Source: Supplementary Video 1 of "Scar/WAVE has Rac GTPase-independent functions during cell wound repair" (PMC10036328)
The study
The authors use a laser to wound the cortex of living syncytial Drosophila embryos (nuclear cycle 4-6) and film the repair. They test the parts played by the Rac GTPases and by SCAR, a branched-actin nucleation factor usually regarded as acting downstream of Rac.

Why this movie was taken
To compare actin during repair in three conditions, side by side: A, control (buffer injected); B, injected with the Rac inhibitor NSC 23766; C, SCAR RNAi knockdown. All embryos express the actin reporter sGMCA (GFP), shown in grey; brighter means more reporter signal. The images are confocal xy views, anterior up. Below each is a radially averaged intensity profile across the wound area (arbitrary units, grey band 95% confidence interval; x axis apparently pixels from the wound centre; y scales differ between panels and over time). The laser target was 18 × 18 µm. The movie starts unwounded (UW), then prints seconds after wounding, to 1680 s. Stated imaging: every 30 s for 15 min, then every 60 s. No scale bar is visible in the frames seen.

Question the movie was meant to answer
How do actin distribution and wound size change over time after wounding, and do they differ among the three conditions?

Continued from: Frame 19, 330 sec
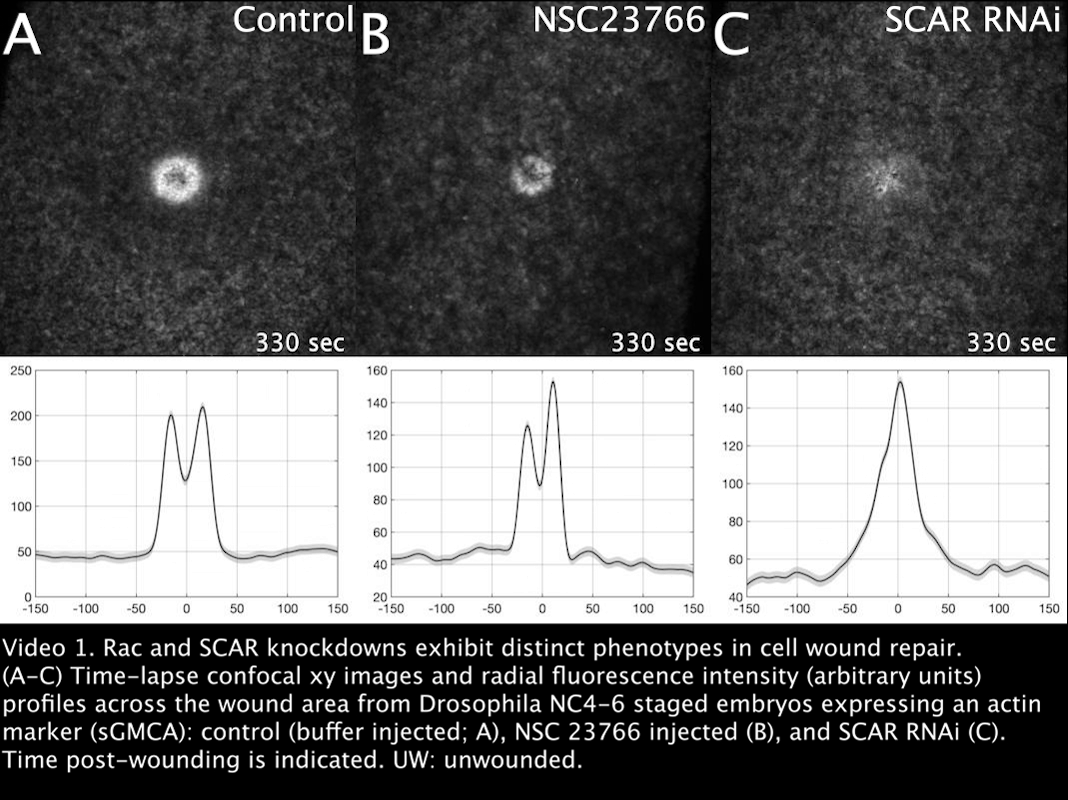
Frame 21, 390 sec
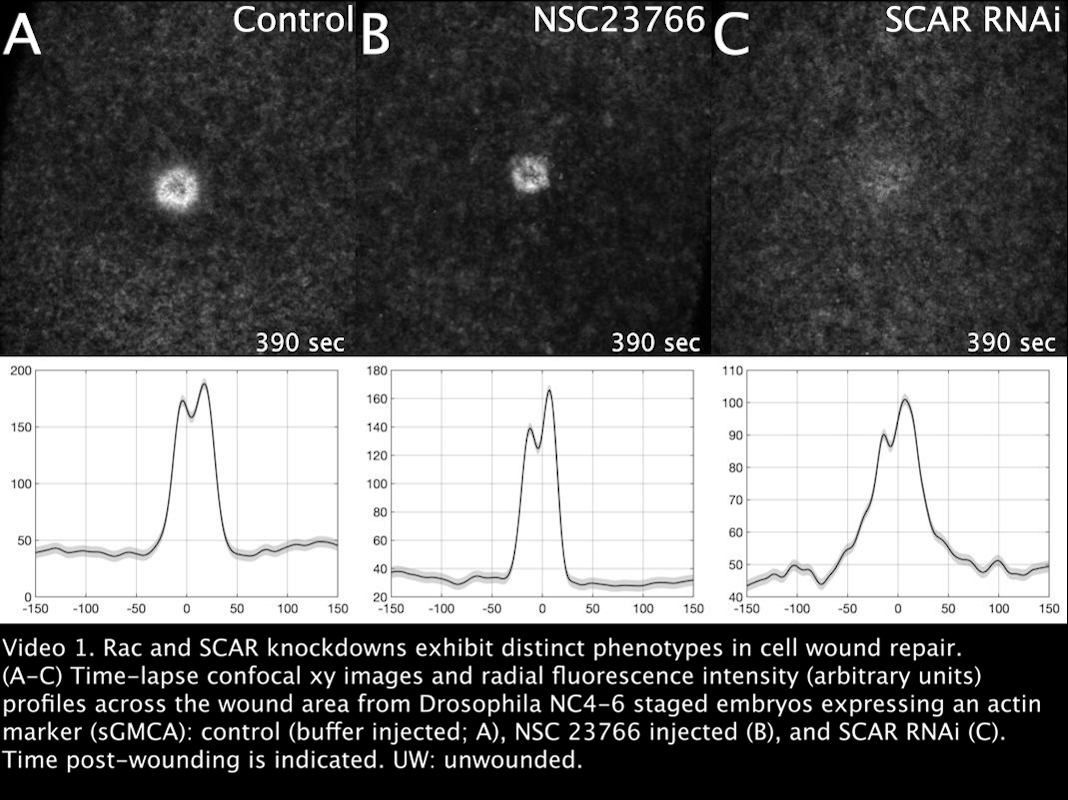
The three cortices are now at different stages of repair. The SCAR RNAi cortex keeps dismantling its patch: central actin drops from about 154 to 97 units by 360 s, then only to 86 by 390 s, while the distant cortex stays near 50. The remaining signal is a diffuse mound, consistent with net disassembly that was fastest at the centre and is now slowing.

The NSC 23766 cortex keeps actin concentrated at its wound. Its broken ring tightens slightly, its peaks rise from 126 and 153 to 139 and 166, and its centre fills from 89 to 125, by infilling or rim overlap. Meanwhile its distant cortex dims to about 30, well below baseline, as the surrounding cortex spreads outward from the wound at about 5-6 units per 30 s. Spreading and actin loss could both thin it, with bleaching or defocus also possible.

The control ring remains open-centred as it closes. Centred on the ring itself, peak actin slips only from about 213 to 202 while the centre fills to 158, but the narrower ring and its centre together hold roughly 14% less actin than at 330 s. Net disassembly is continuing while contraction keeps what remains bright.

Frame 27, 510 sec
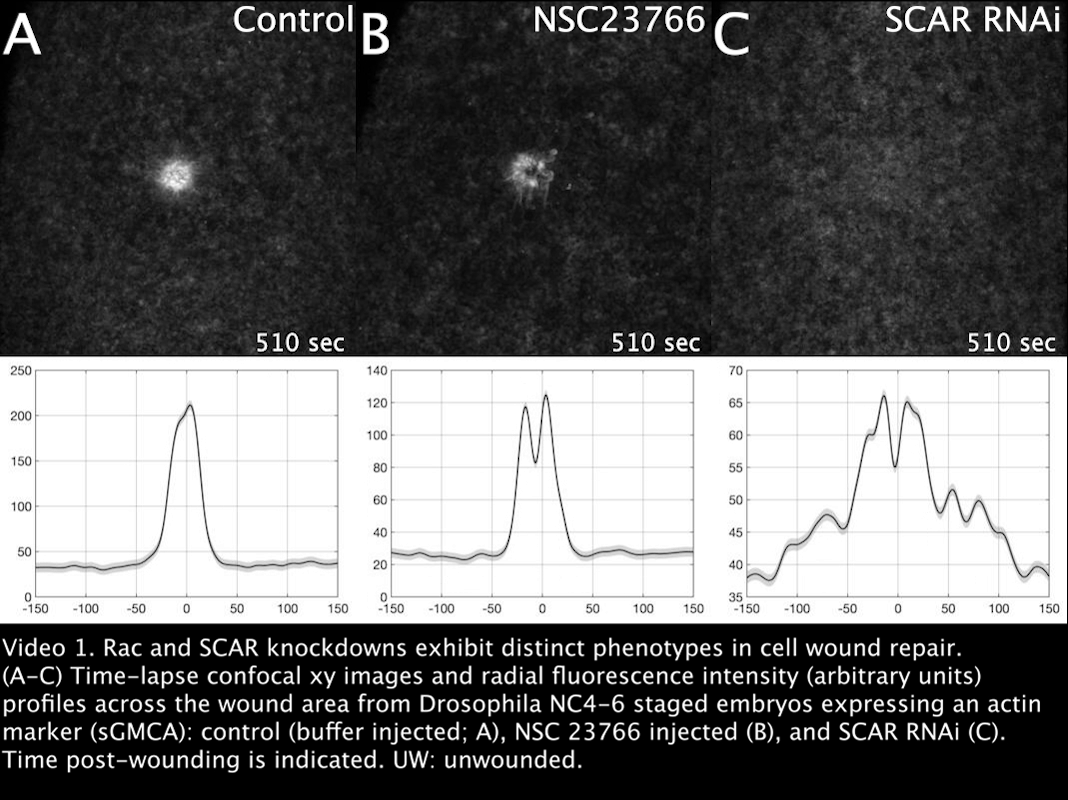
The control cortex finishes closing its ring. The ring holds its two peaks until about 450 s, then merges into a single actin focus of about 212 units as its dark centre fills, while distant cortex slips to about 33-36. The bright focus hides a continuing loss: as the ring converges, the actin in it and its centre falls by about 30%. Filaments are being removed while the remainder is packed together, and short radial strands begin to fringe the focus.

The NSC 23766 ring instead becomes unstable. Its peaks reach about 150 and 180 at 420 s, then fall to 118 and 125. Its centre drops more steeply, mostly after 450 s (about 138 to 83), while distant cortex stays near 25, so general bleaching is unlikely. The rim breaks into clumps. From about 420 s thin strands trail outward along one side, and a curled actin extension grows from another part of the rim. The surrounding cortex spreads outward throughout, at about 7 units per 30 s at first and 2 by the end. It may therefore be pulling on a weak or poorly linked ring, but slight reopening and actin loss inside a closed wound cannot be told apart here.

The SCAR RNAi cortex continues gradual net disassembly, its mound flattening to about 66 with no visible hole, nearing its unwounded level.

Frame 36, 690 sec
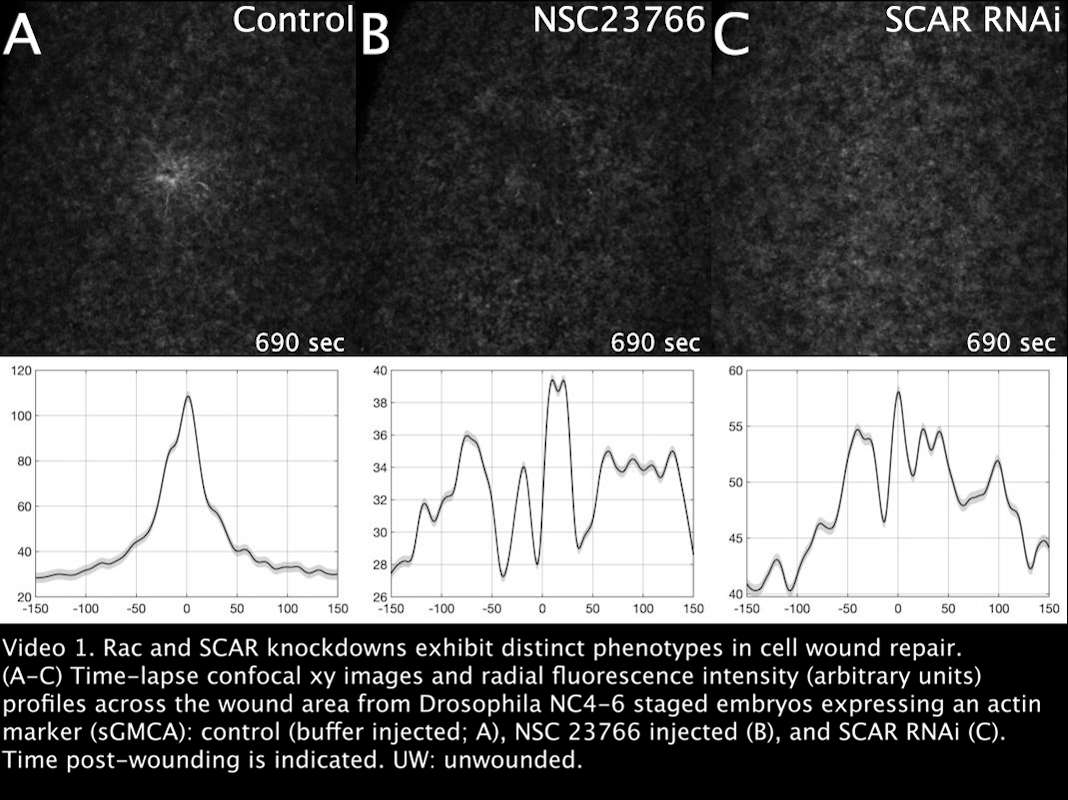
The control cortex has moved from closure to remodelling. Its actin focus falls steadily from about 212 to 108 units and opens into a starburst of fine radial strands, with a small dark slit in it from about 660 s, while signal 30-50 units out rises modestly. Total signal over the wider wound region barely changes, so outward spread or new radial bundles could account for much of the change, alongside filament disassembly at the focus.

The NSC 23766 ring disappears almost completely: its peaks drop from 118 and 125 to 34 and 39, fastest before 600 s, and its centre falls from 83 to 28. One long strand still runs outward at 600-630 s before fading. Surrounding cortex recovers slightly (about 26 to 34), so bleaching cannot explain the loss. The fading peaks move apart by about 10 units, which could reflect relaxation, but no large hole opens. Early disassembly of the ring is therefore the simplest reading. In other work, loss of Nullo also ends the ring prematurely, apparently because it is not anchored to the membrane (PMC9497110), so weak anchoring remains possible here.

The SCAR RNAi cortex stays near its unwounded level, its mound declining only slightly, so its repair-associated actin is largely cleared.

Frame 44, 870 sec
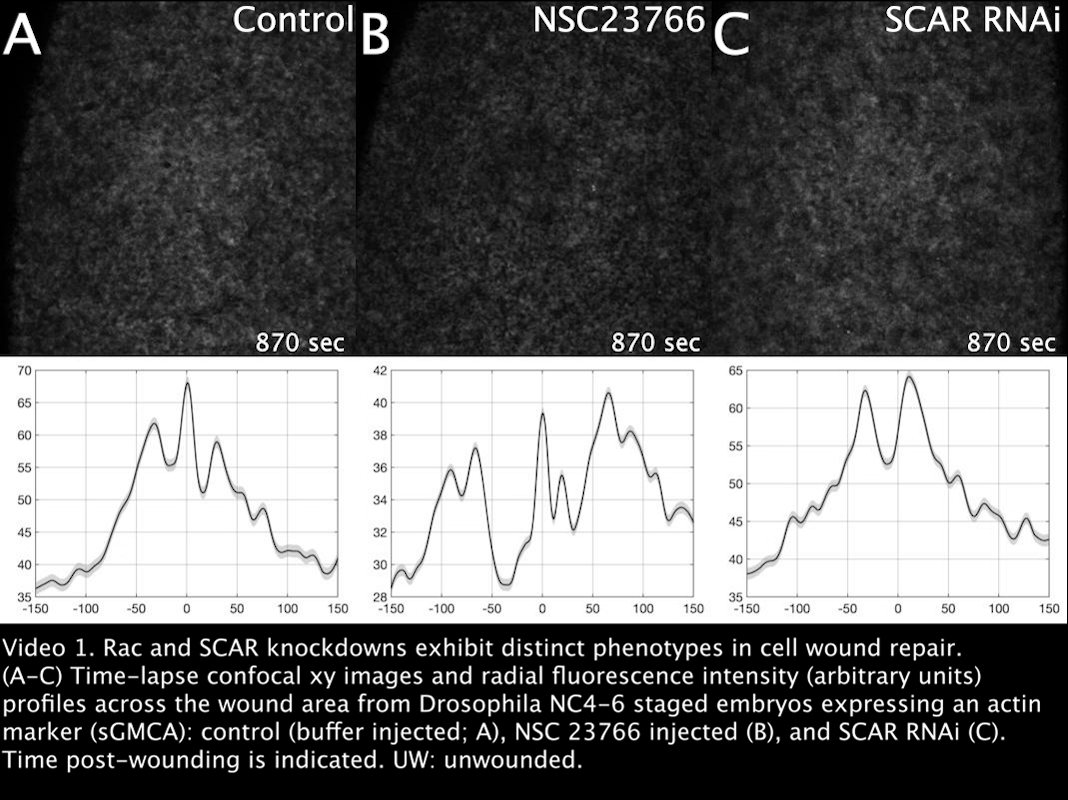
The control cortex finishes taking down its repair actin and returns to a mottled meshwork. Its central focus falls from about 108 units to 83 by 720 s and 69 by 750 s, and the radial strands fade in place and are almost gone by 780-810 s, which favours filament disassembly for this stage. A small actin-poor pit stays open where the strands converged, clearest at 750-780 s when it pulls the profile centre down to about 39, and still visible as a dark dot at 870 s. It could be a last unsealed or inward-folded remnant of the wound; membrane is unlabelled. Around it remains a broad mound of about 55-68, still above the unwounded level.

Cortex far from the wound also brightens, from about 30 to 36-41. From about 780 s its texture converges slowly on the wound region, at roughly 2 units per 30 s, so compaction during a broad cortical contraction could contribute; the embryo edge comes into view too, so a change in focus or shape may add to it.

The NSC 23766 cortex stays flat at about 28-41, with no new ring or clear hole, well below its own baseline. The SCAR RNAi cortex fluctuates slightly above its unwounded level without a sustained trend. Neither treated cortex visibly restarts repair.

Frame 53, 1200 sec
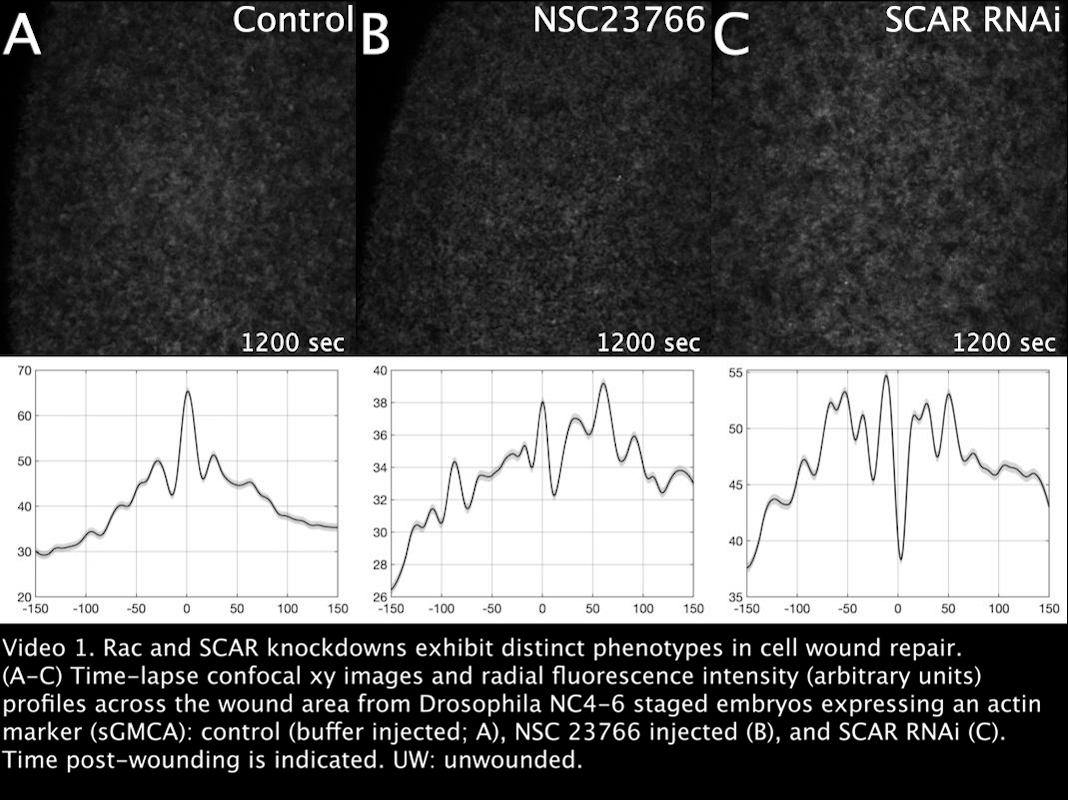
The SCAR RNAi cortex completes its return to a resting-like meshwork. The remaining mound, about 60-64 units at its peaks, flattens mostly after 1020 s, leaving mottled actin at about 43-55 across most of the profile, matching its unwounded range. The brief central dip to 38 averages very few pixels and has no visible hole behind it, so it is not evidence of reopening.

The control cortex is slower to even out: actin about 30 units from the wound centre falls from roughly 60 to 50, yet remains above the surrounding 30-40. Slow turnover of residual repair actin probably maintains this mound, with embryo curvature exaggerating it. The small dark pit at its centre blends into the mottled cortex after about 900 s, suggesting that the last actin-poor spot fills. The distant brightening of 840-870 s has reversed by 960-1020 s and begins to return by 1200 s, so it is a passing surface-wide change, whether from cortical contraction or focus.

The NSC 23766 cortex brightens broadly around 1020-1140 s, then returns to about 26-39. A passing cortex-wide fluctuation or focus fits better than renewed repair. It forms no ring and does not regain its unwounded actin level.

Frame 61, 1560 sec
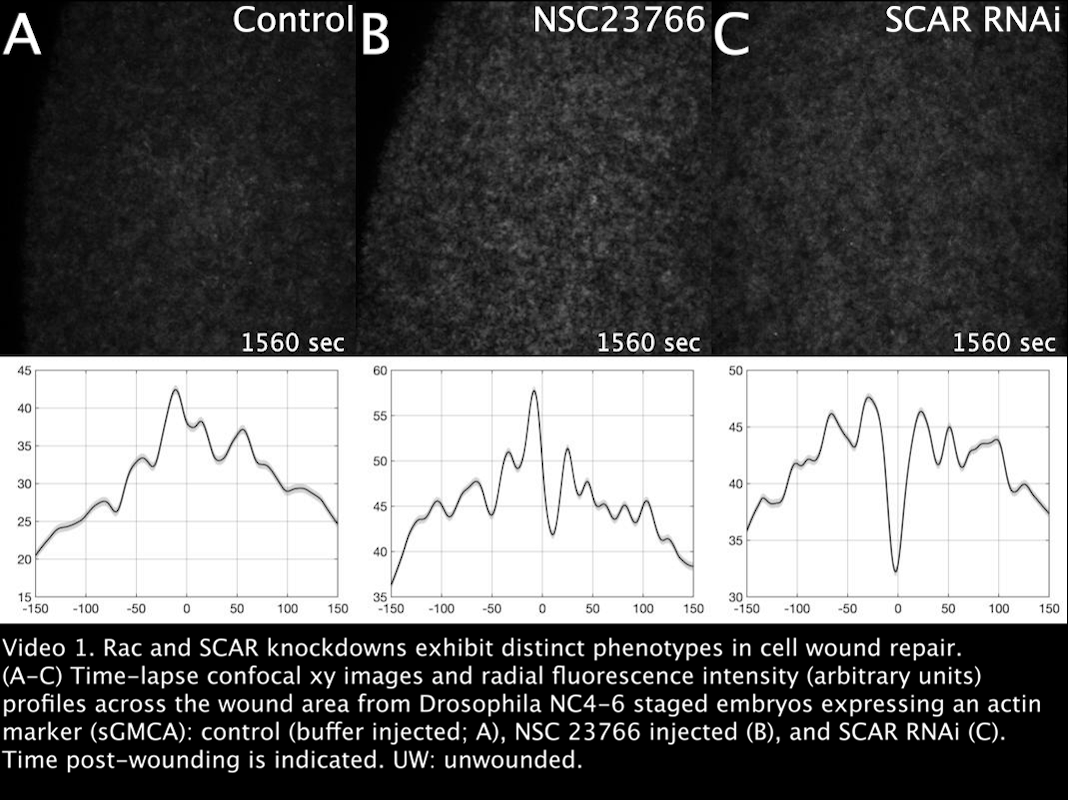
All three cortices are now changing broadly across the surface rather than at the repair site. In control, actin brightens to about 60-72 units near the centre at 1320 s, then dims to about 42, while distant cortex falls from about 35-40 to 20-27. Because both drop by a similar fraction, this is not selective clearance of repair actin; the shallow central mound persists, perhaps exaggerated by curvature.

The NSC 23766 cortex brightens broadly after about 1320 s, from roughly 26-39 to 36-52, with a coarser meshwork but no ring. It approaches its unwounded level without reaching it. SCAR RNAi slips slightly to about 36-47, without a hole.

Focus or bleaching could contribute, but the broad brightenings recur: control's about 450-480 s apart (840, then 1260-1320 s), and NSC's after a similar interval. From other work, the cortex contracts with the nuclear cycles at this stage, most strongly in cycles 4-6 (PMC10645513), and each of these early cycles lasts roughly 8 minutes. A cell-cycle rhythm would therefore explain the brightenings well, though two peaks per embryo cannot prove it.

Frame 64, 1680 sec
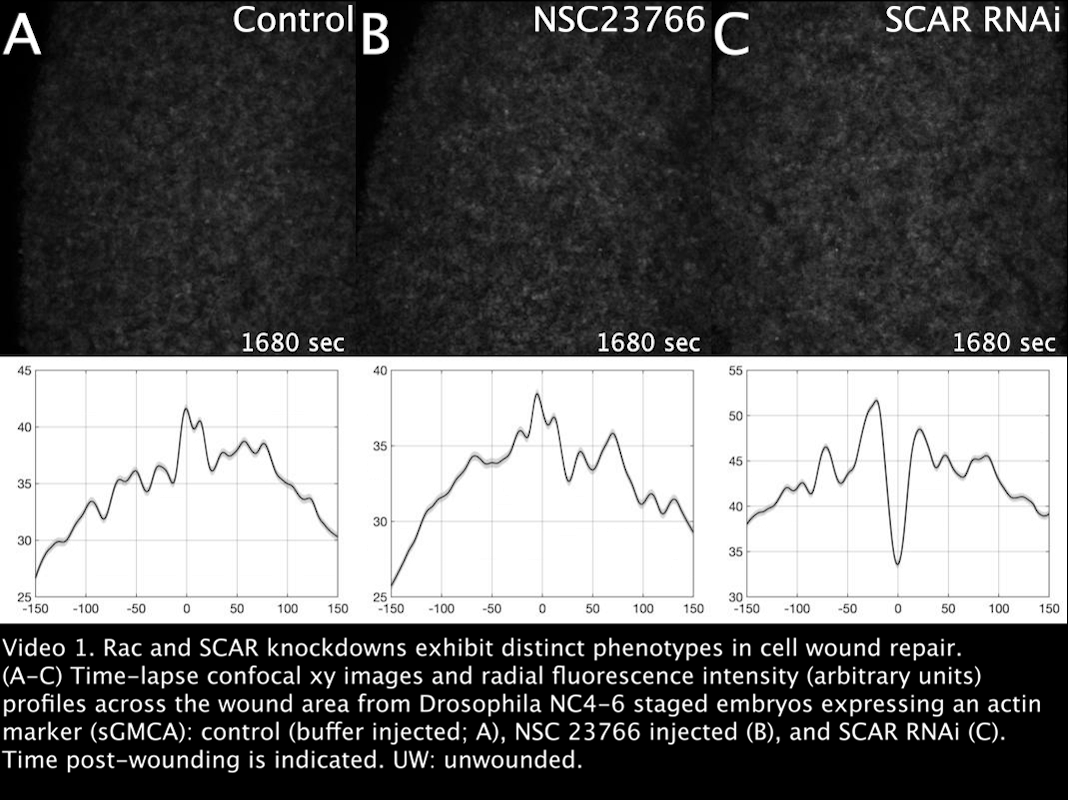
The three cortices end the movie as mottled meshworks with no actin ring or visible hole, and the remaining changes are mostly surface-wide. The NSC 23766 cortex loses its broad brightening, falling from about 36-52 units to 26-38, so its approach to the unwounded level was temporary. This second rise and fall fits a cell-cycle rhythm, though focus remains possible. Control's distant cortex recovers from about 20-25 to 27-30 while its centre stays near 42, so its mound flattens.

SCAR RNAi changes little overall. Its profile still dips at the centre (about 32, 29, then 34), but similarly dark patches lie elsewhere in its coarse meshwork and a weaker dip was present before wounding, so this is not good evidence of a surviving gap.

Across the movie, cortical flow toward the wound began within about 30 s in control, slightly later in SCAR RNAi, and only after 60-90 s in NSC. NSC also delayed ring assembly and its ring vanished early, whereas SCAR RNAi produced a diffuse halo, strong infilling and fast clearance. Rac therefore probably acts through more than SCAR, and SCAR perhaps partly independently, though single embryos, incomplete knockdown and inhibitor specificity limit this.

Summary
The syncytial embryo repairs its cortex as a single cell: the wound opens, probably under resting tension, then surrounding cortex flows inward, actin and, from other work, myosin draw the hole shut, and the cortex is remodelled. All three wounds expanded first.

In control, cortex streamed inward from about 30 to 210 s, fastest at 60-90 s. Actin condensed into a narrow ring by 90 s, with a shallow halo, contracted quickly until about 150 s, then slowed as inflow stopped. The ring lost actin while staying bright, merged into one focus by 510 s, became a radial starburst, and was largely dismantled by 870 s, leaving a tiny dark pit that soon blended in.

The NSC 23766 wound opened until 60-90 s and narrowed without a ring through 210 s on a late, slower inward flow. Clumped rim actin appeared after 240 s and a broken ring by 330 s, which failed after 420 s, while surrounding cortex spread outward, and had almost vanished by 690 s.

The SCAR RNAi cortex built a broad halo, focused it into a rough ring by 180 s, and filled the wound with actin, peaking near 270 s. Most of this was cleared by 390-510 s. All three ended as mottled meshworks without visible holes.

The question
Partly answered. Actin distribution clearly differs among these embryos: at 150 s control has a sharp ring with a shallow halo, NSC 23766 an empty hole without a ring, and SCAR RNAi a diffuse halo, just starting to focus at the edge, with internal actin. By 330 s, control keeps its ring, NSC has a late, broken one, and SCAR RNAi a fading patch; at 690 s only control retains a strong focus.

Wound size rises and then falls in all three. NSC opens longest, while SCAR RNAi loses its hole earliest, by 270 s. Later sizes are ambiguous because actin covers the wound and membrane sealing is unlabelled. One embryo per condition, without statistics, cannot establish typical differences.

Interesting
1. The SCAR RNAi cortex accumulates actin inside the wound from 120-150 s, separated from the rim. Other nucleators, perhaps formins, may fill the gap when SCAR is low. I am fairly confident of the accumulation, but not of its source; other knockdowns in this model also show internal actin (PMC7758051). Photobleaching recovery, Arp2/3 or formin inhibition and side-view imaging would separate assembly from flow or doming.

2. The NSC 23766 wound narrows from about 66 to 27 units between 120 and 210 s without a ring, while the surrounding cortex moves inward at about 6-8 units per 30 s. Control's flow starts a minute or so earlier and peaks about twice as fast. Loss of Rac is known to disrupt this flow severely (PMC9497110). The ringless narrowing and the late flow are clear here; the driving force, and whether a natural cell-cycle contraction adds to it, are guesses. Myosin imaging, unwounded controls matched for cell-cycle time and laser cuts around the wound would test it.

3. Radial actin strands appear as repair actin declines: a full starburst in control from about 510 to 750 s, and one-sided trailing strands in NSC from about 420 to 630 s. None is established in SCAR RNAi. They could be tension-aligned bundles or membrane folds left by closure. Confidence is good for the pattern in control and low for its meaning; membrane co-labelling and laser cutting would distinguish these.

